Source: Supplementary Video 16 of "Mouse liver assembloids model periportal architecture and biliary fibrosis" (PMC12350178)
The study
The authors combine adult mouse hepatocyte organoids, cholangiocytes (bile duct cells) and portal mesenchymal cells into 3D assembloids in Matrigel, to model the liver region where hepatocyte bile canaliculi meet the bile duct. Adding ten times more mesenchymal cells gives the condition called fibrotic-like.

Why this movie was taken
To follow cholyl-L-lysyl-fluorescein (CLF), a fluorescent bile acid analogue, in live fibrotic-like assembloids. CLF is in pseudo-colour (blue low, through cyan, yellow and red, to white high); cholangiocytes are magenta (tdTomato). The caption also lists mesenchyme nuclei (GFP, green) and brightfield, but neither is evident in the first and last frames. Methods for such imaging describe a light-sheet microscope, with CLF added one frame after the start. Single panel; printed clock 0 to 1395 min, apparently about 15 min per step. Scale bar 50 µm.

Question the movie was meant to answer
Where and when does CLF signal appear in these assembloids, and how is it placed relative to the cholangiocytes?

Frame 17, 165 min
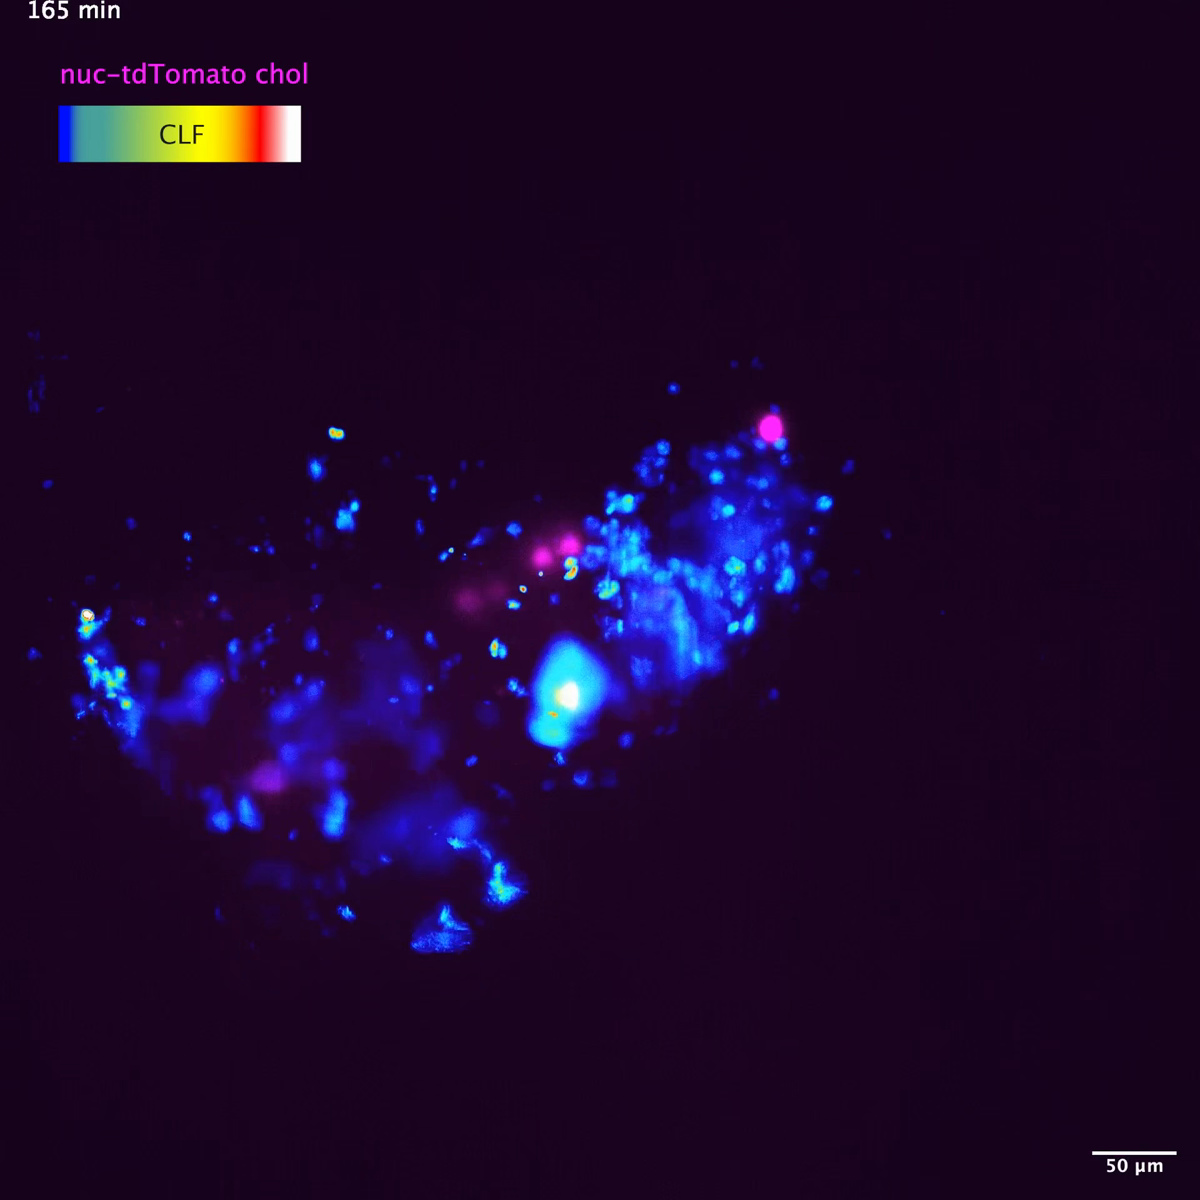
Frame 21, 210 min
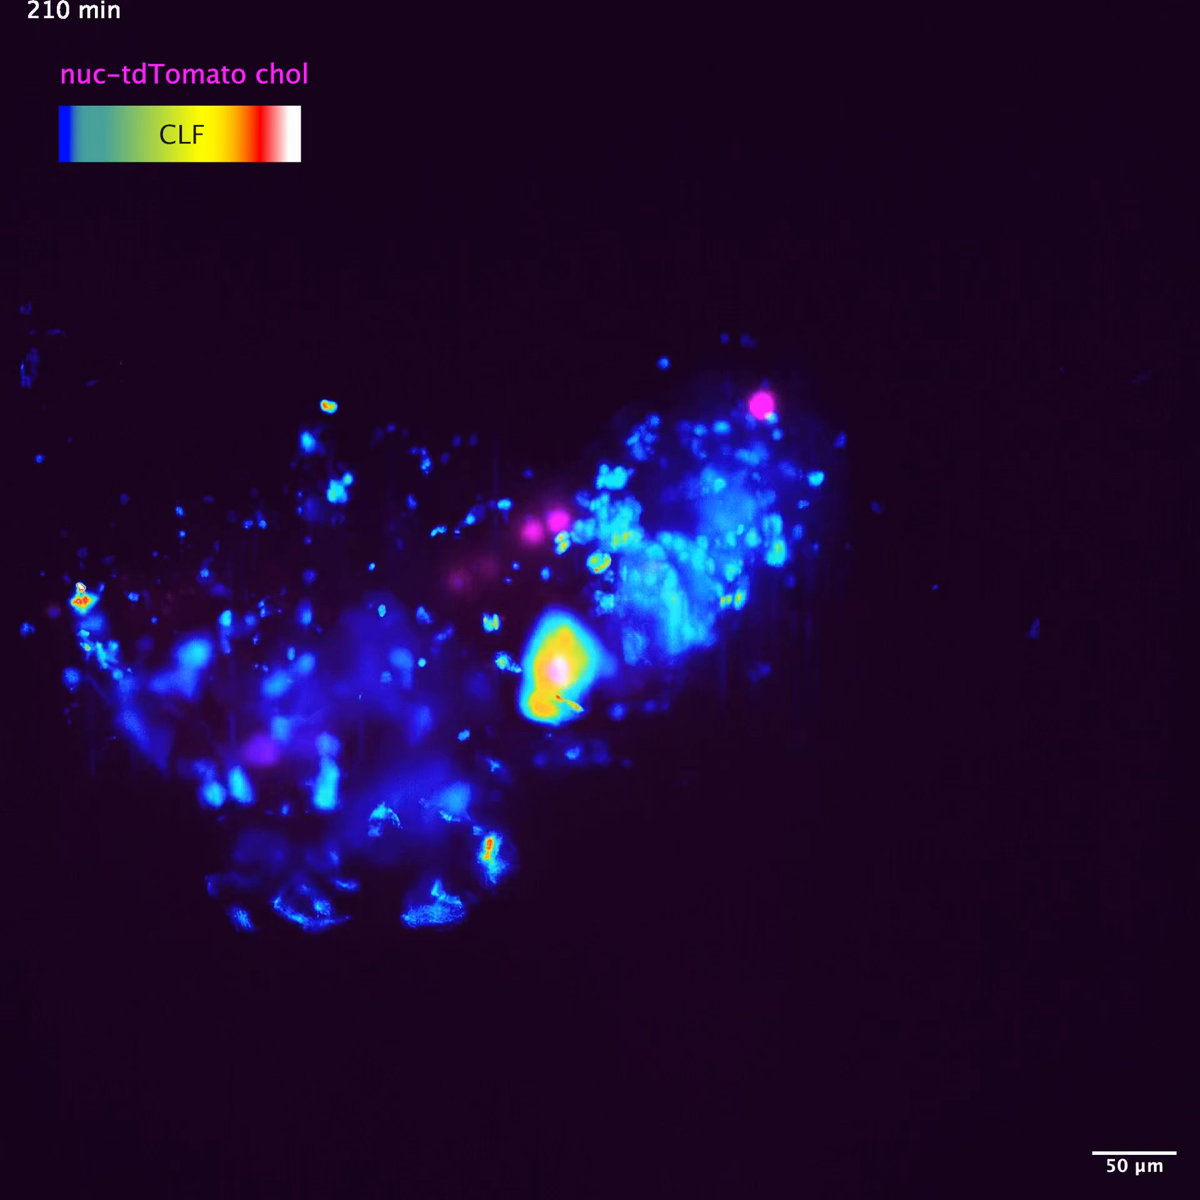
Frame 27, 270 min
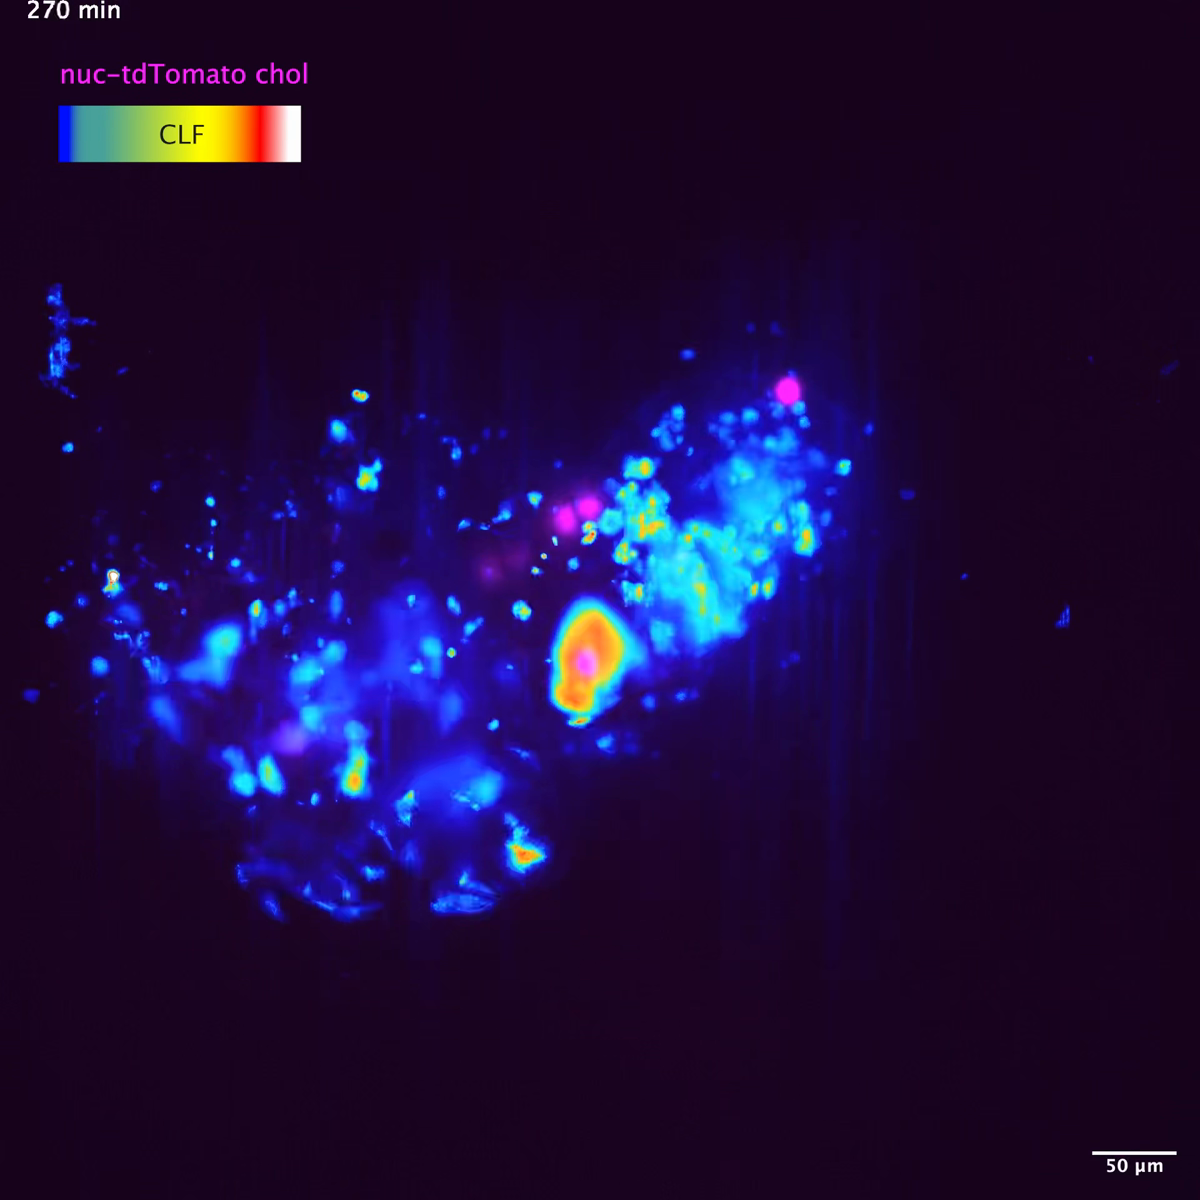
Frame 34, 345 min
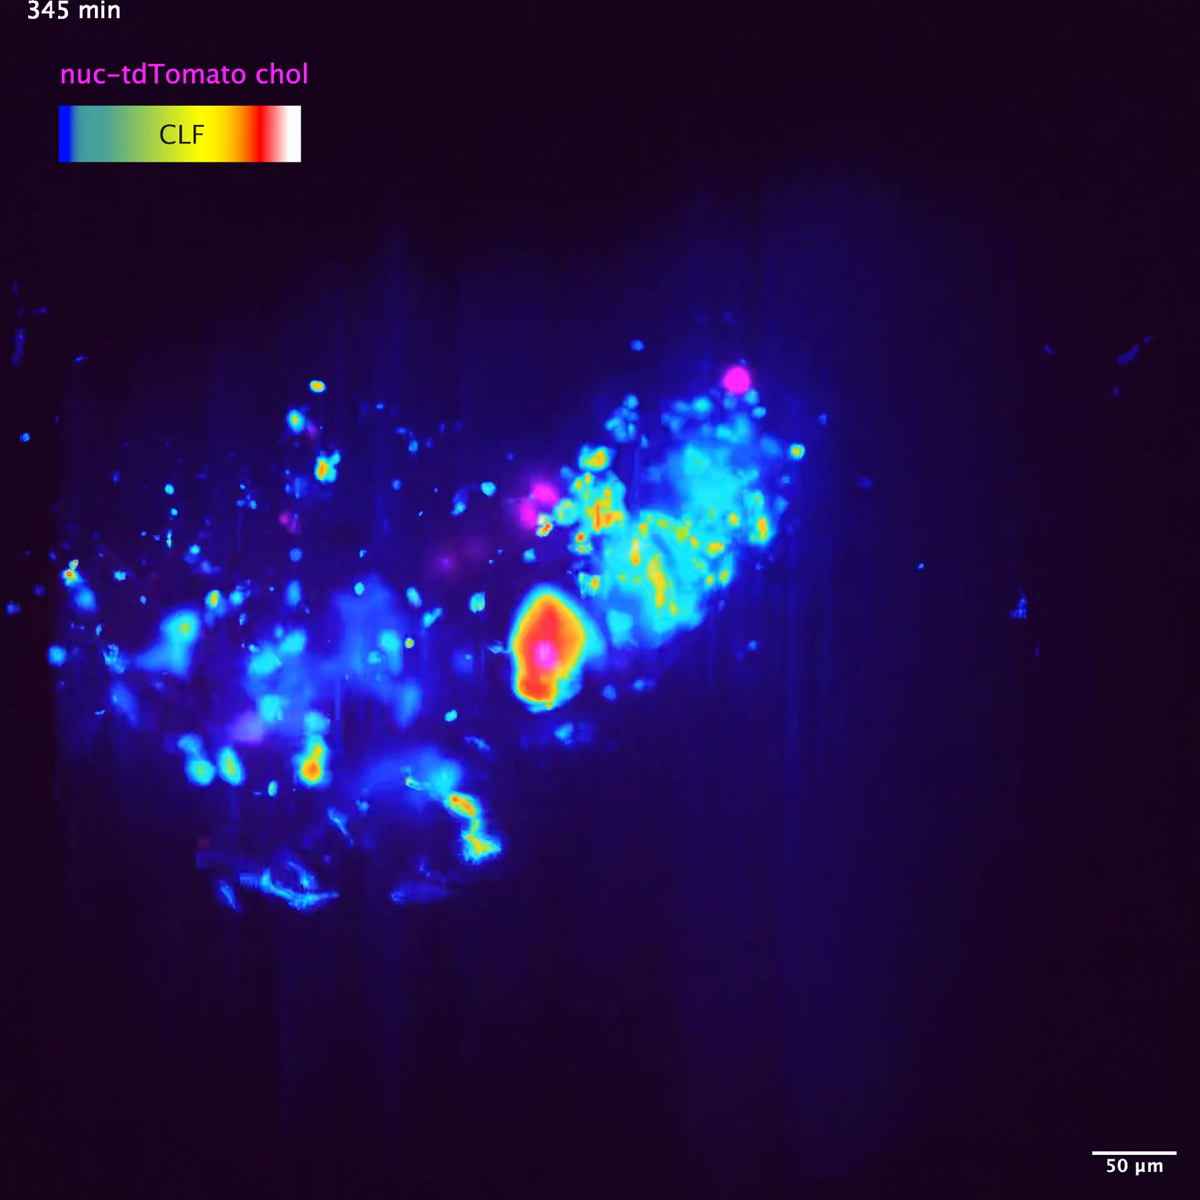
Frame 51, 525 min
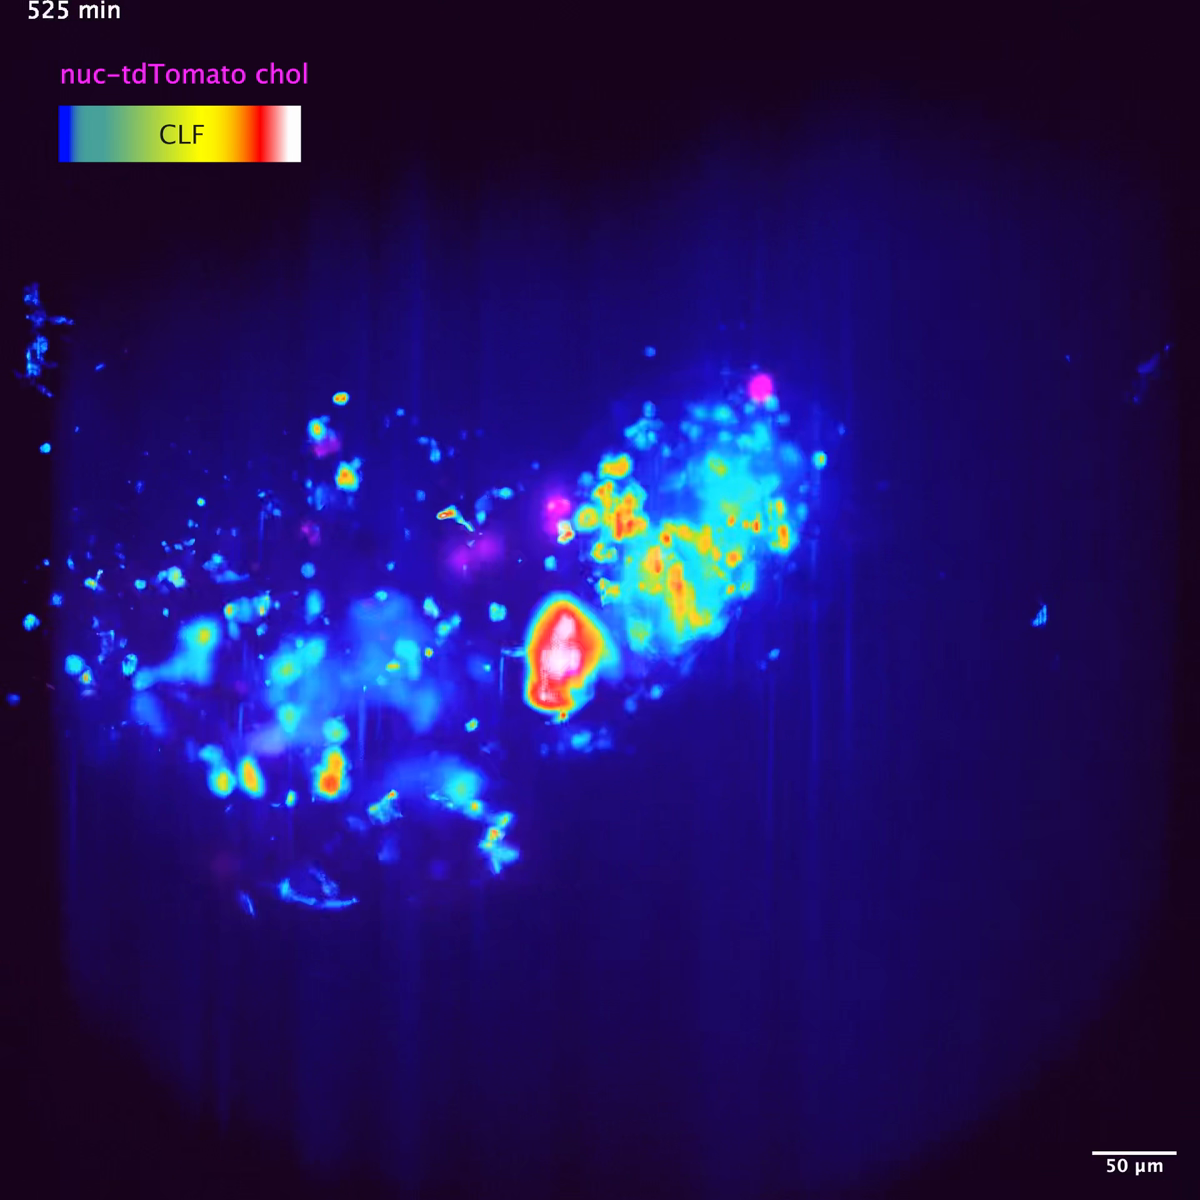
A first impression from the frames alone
One bounded compartment concentrates the most CLF inside an almost fixed outline and never empties abruptly. Frames: a smooth body of about 45 by 65 µm appears at about 90 min and passes every other structure in brightness. It gains a near-maximal core from about 375 min, and its boundary barely moves while signal rises. Neighbouring tissue loads as granules and patches, so this is a different mode of loading. Inference: a sealed lumen fed by export without much water influx, or a permeable dead cell mass that binds dye. Either would differ from the ordinary assembloid lumen, which is reported to fill, empty and refill. The interior is even and no cholangiocyte ring is seen, so both remain open.

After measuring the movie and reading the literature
One liver-organoid blob hoards dye without emptying
In one fibrosis-like mini-liver, one smooth blob about 42 by 66 µm fills with a fluorescent bile acid, keeps nearly the same outline from about 3 hours on and fades only slightly; whether it is a mass of dye-holding cells or a sealed cavity was not tested.

What this body is was not tested: no death dye, membrane stain, z-stack or bleaching recovery is available. The evidence is one body in one fibrotic-like movie.

Healthy liver cells take up bile acids, push them into fine canals and drain them to a duct. In the ordinary assembloid of Video 12 a cholangiocyte-lined lumen fills with the fluorescent bile acid CLF, empties and refills (by eye). Is the bright body here a sealed version of that lumen?

The body is real. It appears at about 90 min and climbs along the uncalibrated colour scale from 0.15 at frame 10 to 0.96 at frame 84, while the bright part of the neighbouring lobe levels off near 0.6 and nearby medium at 0.11. From frame 19 its projected area stays within 2054-2357 µm². It never empties suddenly.

Several results go against the first description. Before frame 19 the apparent area doubles, and growth cannot be separated from thresholding. After frame 84 the level slowly falls to 0.81 while the lobe stays steady, so this is not uniform bleaching. The tdTomato blob near its centre moves to the edge and is outside by frames 102-114, with the body intact. It therefore does not mark the body as one dead cholangiocyte; it may have lain above or below. The white core is partly magenta overlap and near saturation.

A similar bilobed body occurs in one of four other CLF movies, Video 13, an ordinary assembloid. It is textured, loads as a whole and keeps its dye while nearby lumens change. Lasting retention in a bounded body is thus not confined to the fibrotic-like condition. That body is dimmer, however, so the match is imperfect. The paper reports these analogues held inside hepatocytes of ball-like organoids, with more caspase-3, and hepatocyte death and lost drainage in fibrotic-like assembloids. Brightfield of this assembloid, Extended Data Fig. 11d, shows dark tissue and no obvious cyst at the site, at low resolution.

I lean to dye held in a compact cell mass (about 50%) over a closed lumen (about 40%). The smooth contour, high brightness and possible early growth keep the lumen open, and a fixed projected area does not prove fixed volume.

The body is printed in Extended Data Fig. 11d but neither enlarged nor discussed. Of the papers opened, PMC8185093 and PMC13334853 show CLF collecting in connected duct-like structures. What remains new is the time course of one undiscussed body.

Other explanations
(1) Closed or poorly drained lumen fed by export, about 40%. For: smooth contour; much brighter than tissue; Video 12's lumen reaches similar colours when full; early apparent growth; few fibrotic-like assembloids pass CLF to ducts. Against: no tdTomato ring (with nuclear label, a hepatocyte-lined cavity would show none); no feeding canaliculus resolved; no obvious cavity in low-resolution brightfield. A fixed projected area does not exclude growth in depth.
(2) Free equilibration of medium dye into a permeable space, under 5%. Against: level 0.67 at f23 while nearby medium read 0.004.
(3) Display or projection artefact as the main cause, about 5%. Duplicated frames, drift, near-saturation and magenta overlap are real and affect onset area and core, but do not create the body.
(4) A dead tdTomato cholangiocyte whose nucleus sits in the body: unlikely, because the blob leaves and the body persists. The blob may have lain above or below it.

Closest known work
Nearest opened: PMC12350178 (source). Same assembloid printed; reports hepatocyte retention in ball-like organoids and lost drainage in fibrotic-like ones. Left as new: only the time course and outline of this one undiscussed body.
PMC8185093 (opened by keyword): CLF enters hepatocytes, not cholangiocytes, and accumulates in the biliary network by 6 h; connected, duct-lined, no unlined body in the passages read.
PMC13334853 (opened by keyword): CLF drains from canaliculi to ductule-like structures over 60-120 min with rising signal; not fibrotic-like.
Not opened, abstract opening only: PMC4332201, hepatocytes in 3D matrix accumulate more fluorescent bile acid; PMC6694703, bile infarcts after apical membrane rupture in obstructive cholestasis. Leads, not tests.

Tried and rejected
Colour inversion with the printed bar was abandoned because movie hues (cyan 30,216,255) differ from the bar's teal; an empirical path was used. First tracking merged with background before frame 18, so early frames were re-measured with centres set by eye; the frame 9 value is not usable. Uniform bleaching was rejected for the late fall because lobe and medium did not fall. Levels in Videos 12 and 13 were not measured; the comparisons are by eye, so the same measurement has not been shown to catch the emptying in Video 12. Two crops of Fig. 11 missed panel d. Five searches found no described unlined persistent CLF body; this is a limited search.

